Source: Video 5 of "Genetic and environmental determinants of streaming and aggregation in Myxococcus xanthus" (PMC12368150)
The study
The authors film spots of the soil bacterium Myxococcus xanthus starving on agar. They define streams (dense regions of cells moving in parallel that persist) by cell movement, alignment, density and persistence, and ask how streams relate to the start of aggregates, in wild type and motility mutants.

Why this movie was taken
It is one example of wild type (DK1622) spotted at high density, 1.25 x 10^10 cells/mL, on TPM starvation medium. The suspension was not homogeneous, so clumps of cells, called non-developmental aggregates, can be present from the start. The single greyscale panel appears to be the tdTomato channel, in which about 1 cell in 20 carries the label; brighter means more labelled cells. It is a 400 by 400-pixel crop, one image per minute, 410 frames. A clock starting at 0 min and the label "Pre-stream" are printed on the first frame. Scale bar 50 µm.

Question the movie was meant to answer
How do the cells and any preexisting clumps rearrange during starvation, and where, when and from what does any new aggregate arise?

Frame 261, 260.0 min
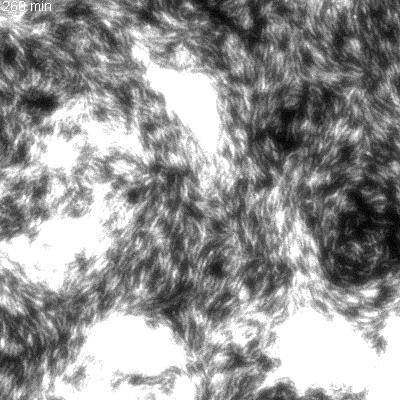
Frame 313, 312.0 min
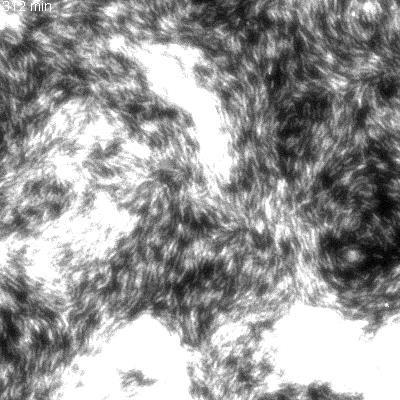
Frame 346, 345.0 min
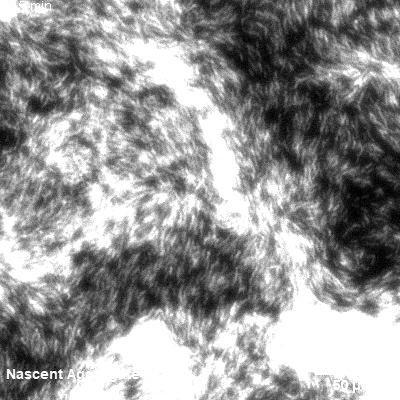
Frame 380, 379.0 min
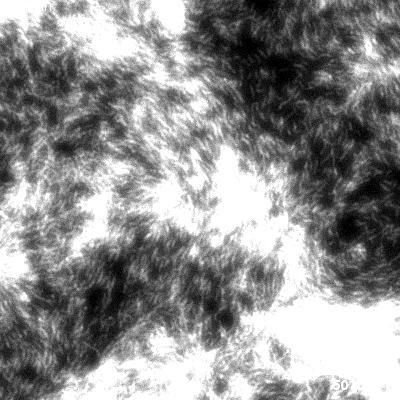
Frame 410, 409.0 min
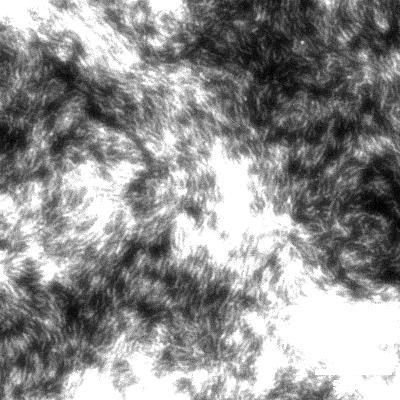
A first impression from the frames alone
Several distant regions reorganise within about 50 min, dividing the field into label-rich and label-poor territories. Seen: after roughly five hours of gradual change, several events fall between about 327 and 379 min. The layer right of the bridge darkens, the left domain brightens, a label-poor band sharpens below it, the upper right patch appears, the uppermost clump breaks and shifts, and the lower left clump loses its solid core after staying compact until about 350 min. The diagonal edge between bright and dark territory is more than 100 µm long. Inference: such near-coincidence suggests a shared switch, such as a change in reversal behaviour, cohesion or C-signalling, or a density instability that depletes one region as it fills another. A change in focus or film wetness might contribute, but the opposite changes in neighbouring regions argue against a simple exposure change. The notes describe these events separately.

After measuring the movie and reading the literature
A starving bacterial layer rearranges all at once
After hours of slow change, a dense layer of starving bacteria redistributes within about an hour across the whole view, with a brief rise in how long local drift keeps its direction and a lasting fall in alignment, in all five high-density wild-type movie crops checked (three recordings); the cause was not tested.

What is missing comes first: reversals were not tracked, no csgA or frz movie exists here, and the only non-aggregating control is a low-density mutant. Mechanism is therefore inference.

At high density, starving Myxococcus spend about five hours streaming in a dense layer around old clumps. The first reader saw many distant parts of this movie change within about 50 minutes. That is real. The spread of brightness steps stays at 12-14 units until about 315 min and doubles to 27 at 345 min; half of all tiles make their largest change between 320 and 375 min. The right layer and the band below the left domain lose about half their signal. Two details fail: the left domain dims, and only one of three clumps measured loses its core in the window. No stage or focus step accompanies the onset.

The event recurs in all four other high-density wild-type crops: five of five crops, but three recordings. Brightness changes peak at 345 and 346 min in two crops of one recording, 312 and 318 in two of another and 325 in the third. That suggests timing is shared across a spot, on only two pairs of crops. Flow timing is looser: the first pair differs by 19 min.

In five of five crops local drift becomes more persistent and then relaxes (main movie 0.11, 0.28, 0.16), while speed changes by -1 to +28%. Local alignment falls in five of five. In-plane flow partly predicts brightness change, r 0.30-0.48, so material moves sideways, but most variance is unexplained and the mutant movie passes the same test at 0.54. That mutant also has a small rise in persistence, so a rise alone is not specific. Fewer or biased reversals would fit; a density instability alone would too, with persistence as its consequence.

The paper already plots much of this. Fig. S2 shows stream area falling nearly together in the crops of each replicate, and Fig. S3 shows mean alignment falling after aggregation. The parts I read do not name a synchronous switch or a persistence pulse. Fig. S4 has some aggregates starting as early as 170 min, so initiation itself is not strictly synchronous. Murphy 2023 describes a burst of motion and reversal-biased aggregation, and the source cites spinodal aggregation at high density. I score this as a new case of a known kind; the transient persistence is the part worth testing.

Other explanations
1. Focus, illumination or stage step: about 3% as main cause. For: about 10% loss of texture contrast after 340. Against: no step at onset, opposite changes in neighbouring regions, repeats in 5/5 crops. A spot-wide environmental trigger such as drying was not tested.
2. Density or mechanical instability without a switch in cell behaviour: about 35%. For: the paper cites spinodal-type aggregation at high density; persistence may be a consequence of transport; speed rises in some crops. Against: similar timing in crops with very different clump content. It could also be the downstream step of the preferred explanation.
3. Local clump break-up spreading outward: about 12%. For: one clump loses its core in the window and onsets spread over about 30 min. Against: Videos 2 and 4 change away from clumps, and no obvious front in the onset maps. No formal front test was made.
4. C-signalling or frz switch specifically: cannot tell; no such mutant movie.
5. Alignment loss from lower label density, contrast or multilayering: open. Contrast-normalised single frames and a larger window still show it, but Video 8's alignment jumps up near 305 with an imaging step, so the measure does respond to imaging.

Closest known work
PMC12368150 (source, opened): nearest. Figs S2 and S3 plot the synchronous fall of stream area and the fall of mean alignment. Left as new: the near-coincident rearrangement of brightness as one event, and the rise and fall of flow persistence.
PMC10654071 (Murphy 2023, opened, passages): nearest other paper. Same: a "burst of motion, coordinating into streams of cells via adjustments in speed and reversal frequency", and aggregation by slowdown and biased reversals. Differs: that burst is at stream formation, whereas here streams already exist; their tracking begins after initial aggregates, 4-5 h after plating.
Liu et al. 2019 (source ref. 46; not found, not opened, known only through): density-dependent nucleation versus spinodal decomposition; predicts field-wide separation at high density.
PMC7363006 (one keyword query, no passage returned; in effect abstract only): behaviours behind csgA and pilC rescue.
PMC11754464 (abstract only): polar order and layer formation. PMC10701913 (abstract only): mrpC promoter mutation gives asynchronous development.

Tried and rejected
Focus or stage jump: none at onset. "Left domain brightens": it dims. Common 4-sd onset rule: triggered in 3/5 HD crops because of baseline choice. Per-tile onset test: weakly specific, placebo 26-33% against 38-52%. First multi-movie flow run: saturation mask too lax, giving 5 px/min speeds, false peaks and continuity r near 0 in main and Video 2; redone with a per-frame mask. Subregion alignment change-points: too noisy, and one of 9 subregions in main rises slightly. Subregion flow: 9/9 in main by maximum, but no null; in Video 5 four of 9 amplitudes are only 0.06-0.09. Video 8 control: low density, different strain, flow autocorrelation already 0.78. Optical flow recovered synthetic shifts of 2, 4 and 6 px, but only uniform shifts were tested.

